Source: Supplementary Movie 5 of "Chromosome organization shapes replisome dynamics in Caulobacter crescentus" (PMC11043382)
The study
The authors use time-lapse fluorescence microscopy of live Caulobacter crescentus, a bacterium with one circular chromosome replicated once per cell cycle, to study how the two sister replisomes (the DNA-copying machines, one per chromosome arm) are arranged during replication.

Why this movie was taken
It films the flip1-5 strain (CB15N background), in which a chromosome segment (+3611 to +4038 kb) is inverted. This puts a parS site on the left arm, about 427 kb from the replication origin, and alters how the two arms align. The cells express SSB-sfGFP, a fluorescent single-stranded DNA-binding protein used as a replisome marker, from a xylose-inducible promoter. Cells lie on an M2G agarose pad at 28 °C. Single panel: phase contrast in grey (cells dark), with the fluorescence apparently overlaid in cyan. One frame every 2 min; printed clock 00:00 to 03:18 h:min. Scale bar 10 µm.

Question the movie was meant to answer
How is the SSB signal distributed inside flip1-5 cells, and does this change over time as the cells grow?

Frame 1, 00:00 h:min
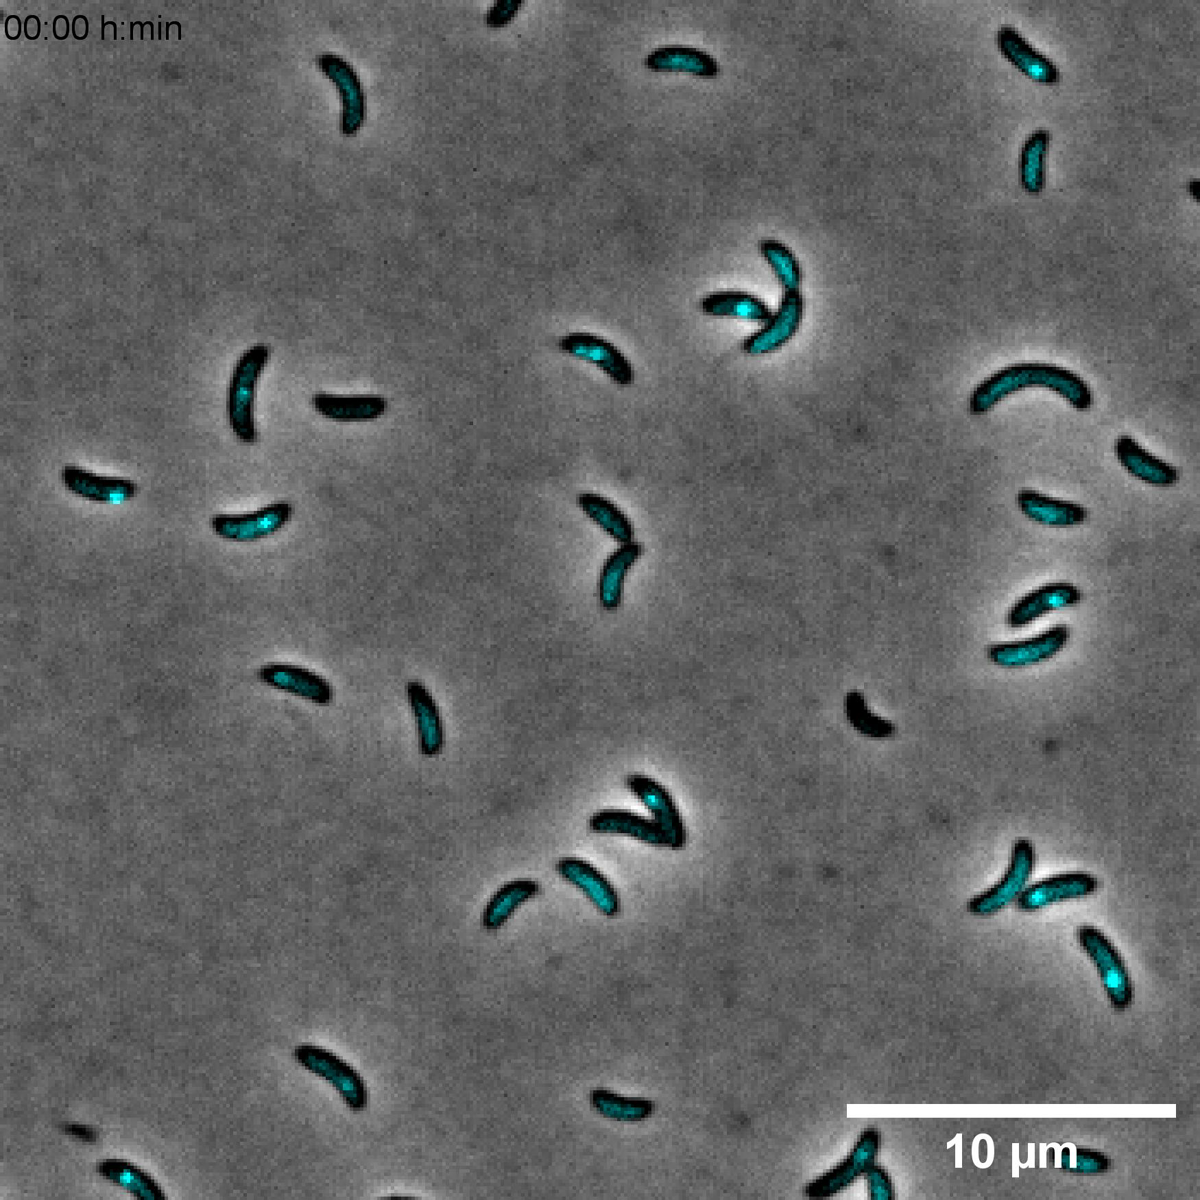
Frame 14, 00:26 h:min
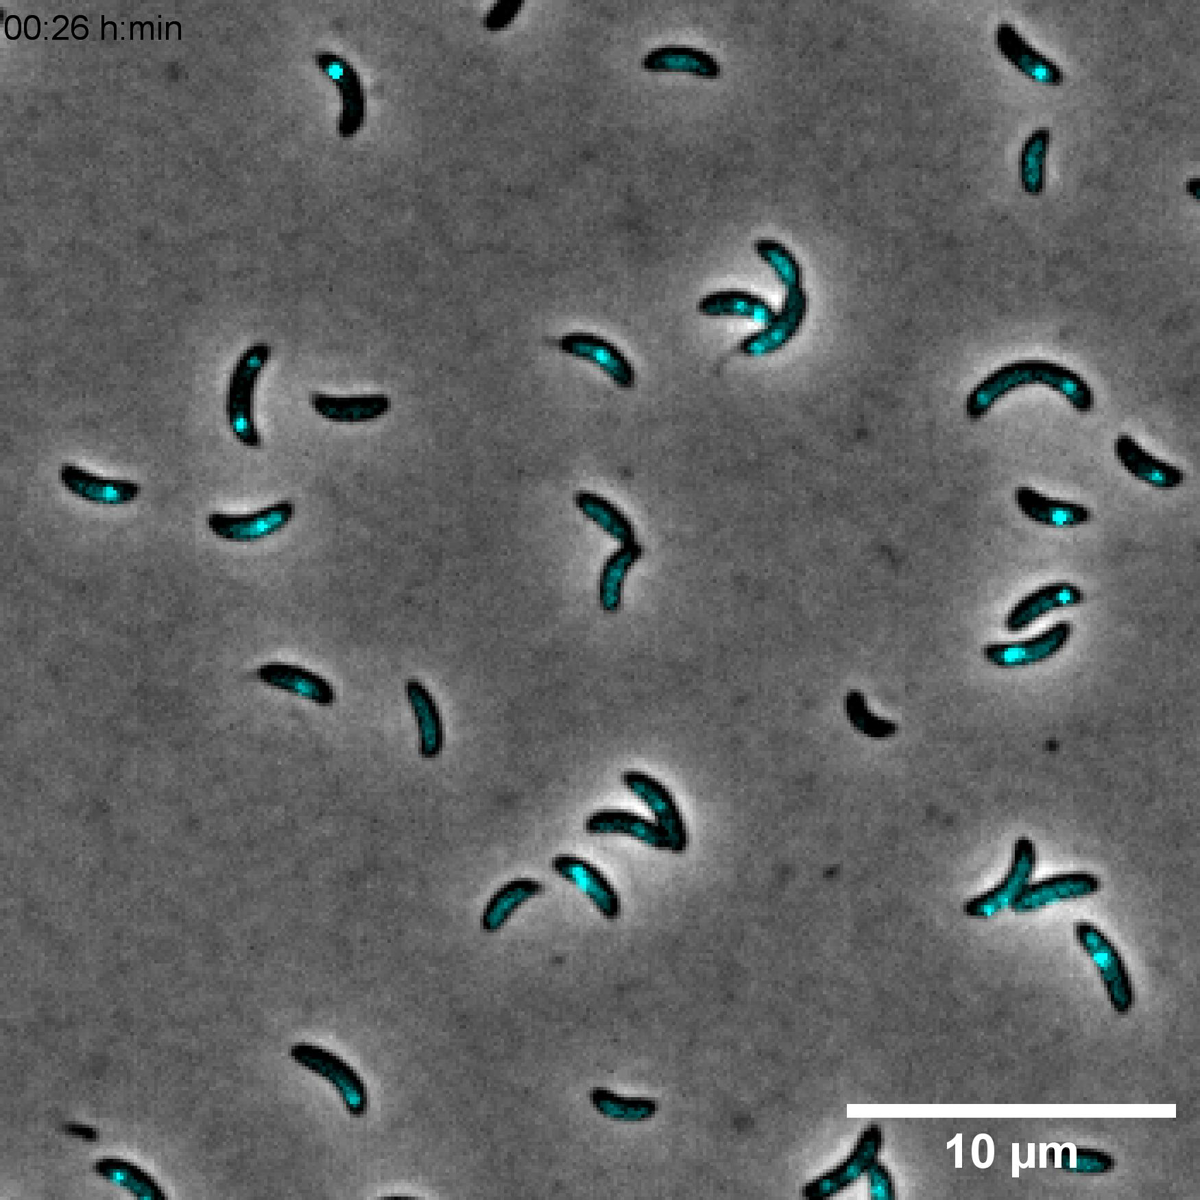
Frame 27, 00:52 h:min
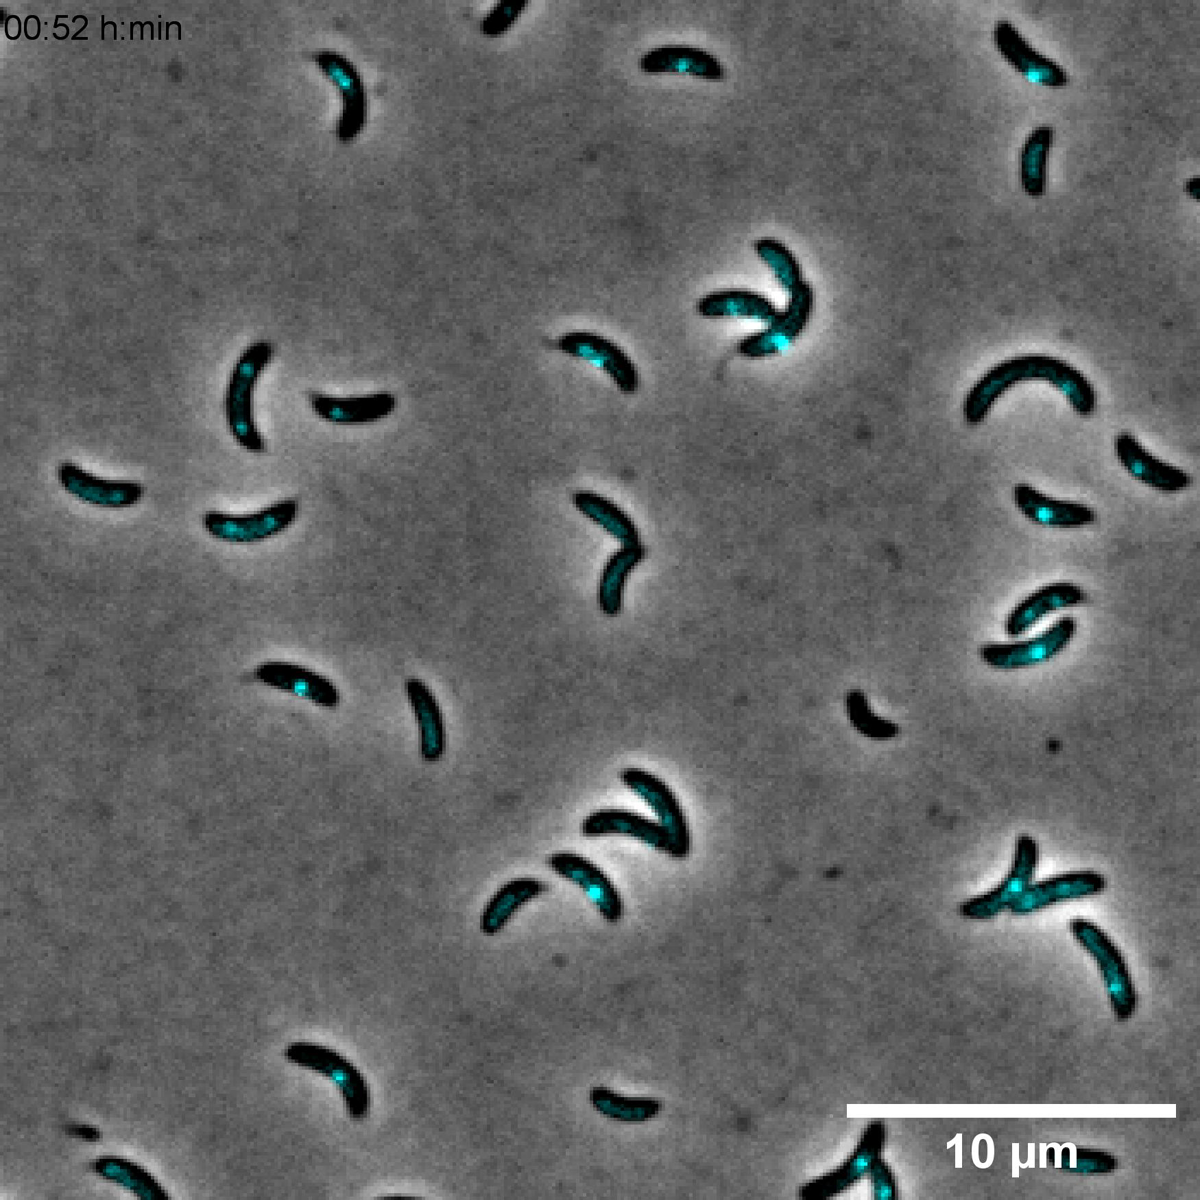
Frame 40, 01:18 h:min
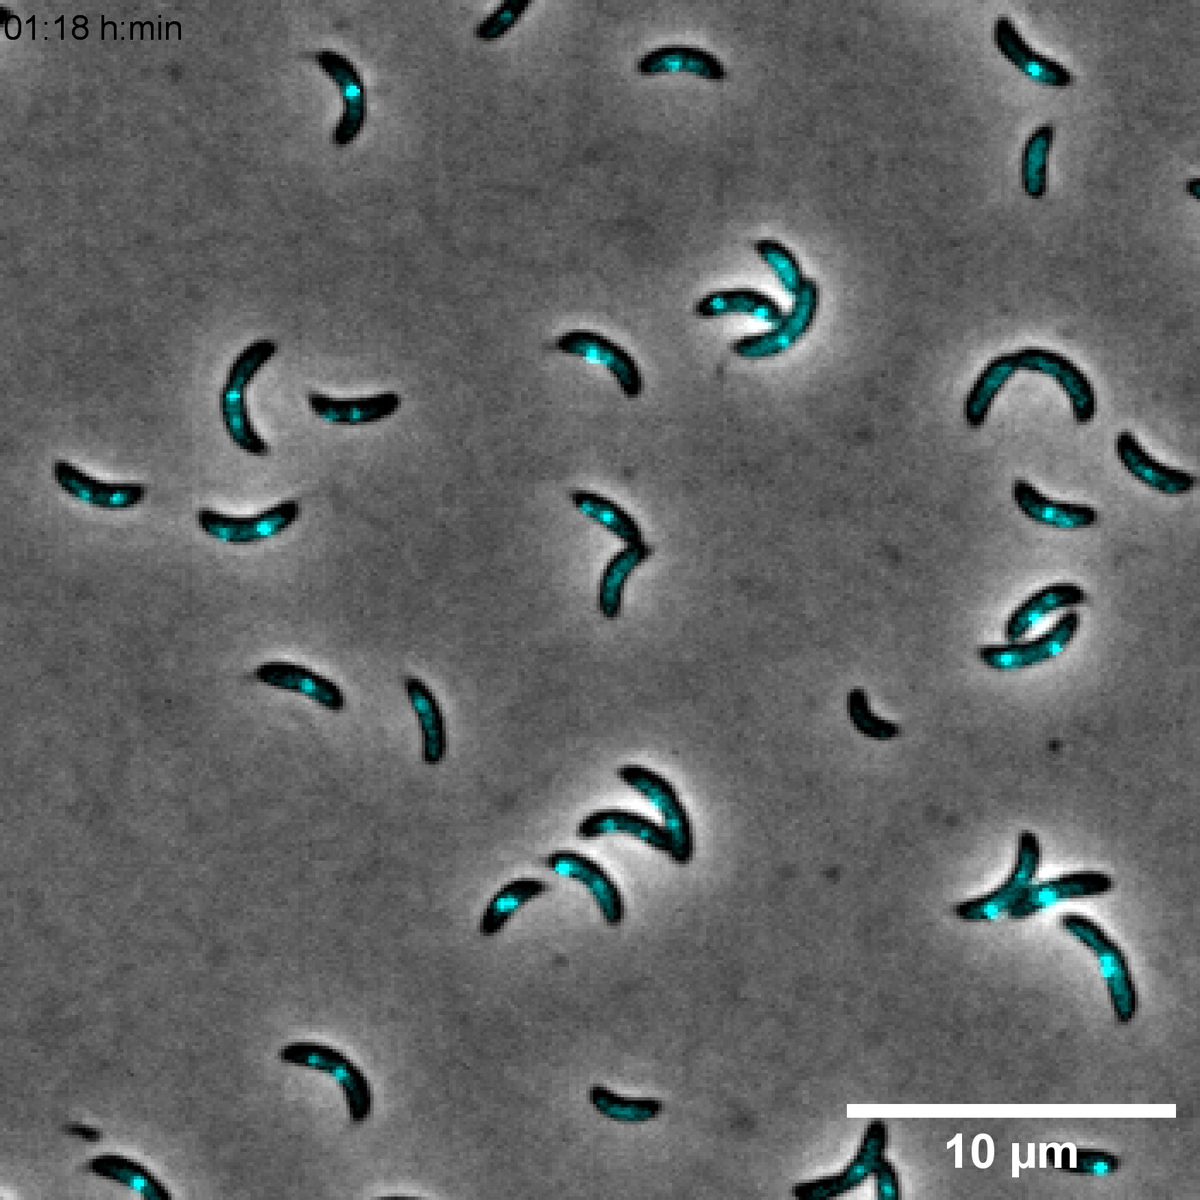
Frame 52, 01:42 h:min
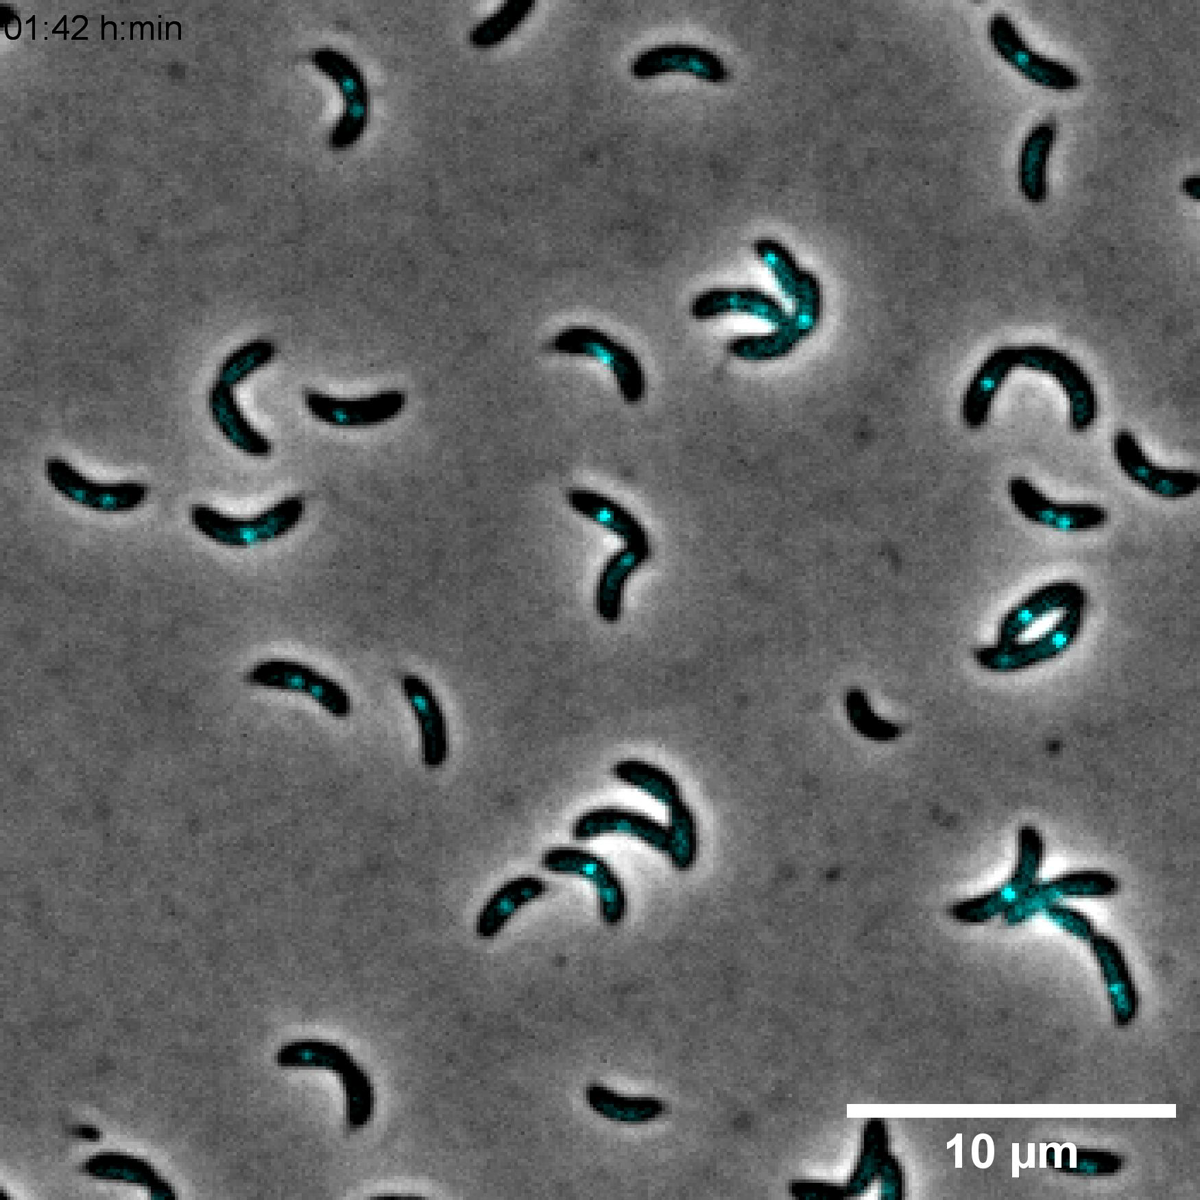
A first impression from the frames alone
Genetically identical cells range from almost never to about 60% of frames with separated replisomes. Seen: by the summary's measurement, single cells range from 2% to about 60% two-spot frames, and even the two cells of the end-to-end pair differ (lasting in the lower, brief in the upper). The background does not explain this, since every cell carries the same inversion. A fixed geometric offset should separate forks in every cell. Inference: cells may differ in arm-alignment state, SMC loading, ParB anchoring, or which pole holds parS. Viewing angle and one spot dimming are simpler contributors.

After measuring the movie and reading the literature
Identical cells separate their DNA-copying machines unequally
In 20 bacteria of a strain with a rearranged chromosome, the share of film frames in which the two DNA-copying machines were seen apart ranged from 3% to 47%, more than chance allows, but the source paper already plots a similar spread with another marker.

A bacterium copying its circular chromosome uses two machines, one per arm. In normal Caulobacter they travel together and look like one spot. In flip1-5, the site where the arm-aligning protein SMC loads has been moved, and the two spots often part. The question was whether cells with this same rearrangement differ by more than chance. Their cause of difference cannot be tested here: ParB, SMC, arm identity and depth were not imaged.

They do differ. In 20 cells followed through their first round, the share of frames with two resolved spots ran from 3% to 47%. The top value moves with the settings, so the first reader's 60% is approximate. The end-to-end pair is clear: 5% in the upper cell and 45% in the lower, or 39% if doubtful wide separations are removed. Thirteen wild-type cells reached at most 18%. 'Almost never' fits few cells: 19 of 20 split in at least two of three neighbouring frames, matching the 94.9% in the paper.

A model in which all cells share one time course, with realistic persistence, gave half the observed spread, and none of 1500 simulations matched it. The excess survives in the ten nearly complete rounds, without the pair, and without crowded cells. Allowing for brightness and length absorbs much of it but not all (p 0.008). Wild-type cells also vary slightly more than chance (p 0.03), so some variation is not special to this strain.

What causes the spread is inferred. The distribution shows no two classes. Cells that split longer also split wider, and splitting is rare early. Daughters of three barely-splitting cells show two spots in 5 to 8 of 21 frames, against 0 to 1 in six wild-type daughters, so those lineages are not permanently unsplit. Persistence from first to second half of a round was not found in the complete cells, which weakens any idea of a fixed cell state. Loosened coupling with variable chromosome conformation is the best fit.

The paper already contains most of this. It plots the spread of DnaN split durations in this strain in Fig. 4g, and the review file shows 13 SSB kymographs that differ visibly. Supplementary Fig. 21 could not be opened. Only the SSB fractions per cell, the test against chance and the neighbour comparison are added. The spread is genuine but expected.

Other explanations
1. Brightness and detection (about 20% as the main cause, certainly a contributor). For: a null using each frame's brightness, cell length, time and previous state widens the expected SD to 0.113 (95% limit 0.136) against 0.145 observed, p 0.008, so much of the excess is absorbed; mean cell fluorescence nearly tracks the fraction (rho 0.42, p 0.06); continuous tracks often drop below threshold. Against: focus contrast does not predict it (rho -0.25, p 0.29), and low cells 2, 4 and 14 have the three highest median contrasts. Splitting itself dims a spot, so this null probably over-corrects.
2. Viewing angle (about 3%). Median separations in the splitting cells are mostly 0.8-1.5 um along the long axis, more than a flat-lying cell about 0.5 um thick could hide (established cell size). No z-stack exists.
3. Partial observation windows (about 2%): the excess holds in the ten near-complete cells alone.
4. Mixed or reverted genotype (about 3%): no clear second class, and three low cells have daughters with two spots. No genotyping.
5. Lasting differences such as SMC level, ParB anchoring or pole identity (about 7%): untested. In the one pair the earlier-starting cell barely splits and the later one splits.

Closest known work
PMC11043382 (source, opened) is the nearest: same strain and effect, with a spread of DnaN split durations in Fig. 4g. What is left as new is only the SSB fraction per cell, the test against chance, and the neighbour comparison.
PMC5583512 (passages read): made Flip 1-5, SMC loads at the moved parS and arm alignment weakens from about 330 kb from ori; the flip1-5 passages read use population Hi-C and ChIP, with no replisomes.
PMC5293282 (passages read): E. coli and B. subtilis replisomes stay within the diffraction limit for most of the cycle, 74-85% co-localised, and it stresses high cell-to-cell variation; normal chromosomes.
PMC9859026 (passages read): E. coli replisomes split one-quarter to one-half of the way through replication; similar timing, different species, no inversion.
PMC7305307 and PMC2288635 (abstracts only): independently moving E. coli replisomes.

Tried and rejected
Four detector settings, five-frame averaging, display clipping, window trimming and four kinds of cell exclusion left the spread in place. Starting cell length (rho 0.28, p 0.23), focus contrast (p 0.29) and replication duration (rho -0.44, p 0.051) do not clearly predict the fraction. Results against a stronger reading: no bimodality; half-round persistence lost in the ten near-complete cells and wild type also over-dispersed; brightness-aware null absorbs much of the excess. Quantifying the DnaN flip1-5 movie was dropped because segmentation failed in several cells. Cells 5 and 27 (rounds cut by the film's end), 9 (long, already dividing) and 20 (no spots) were left out.

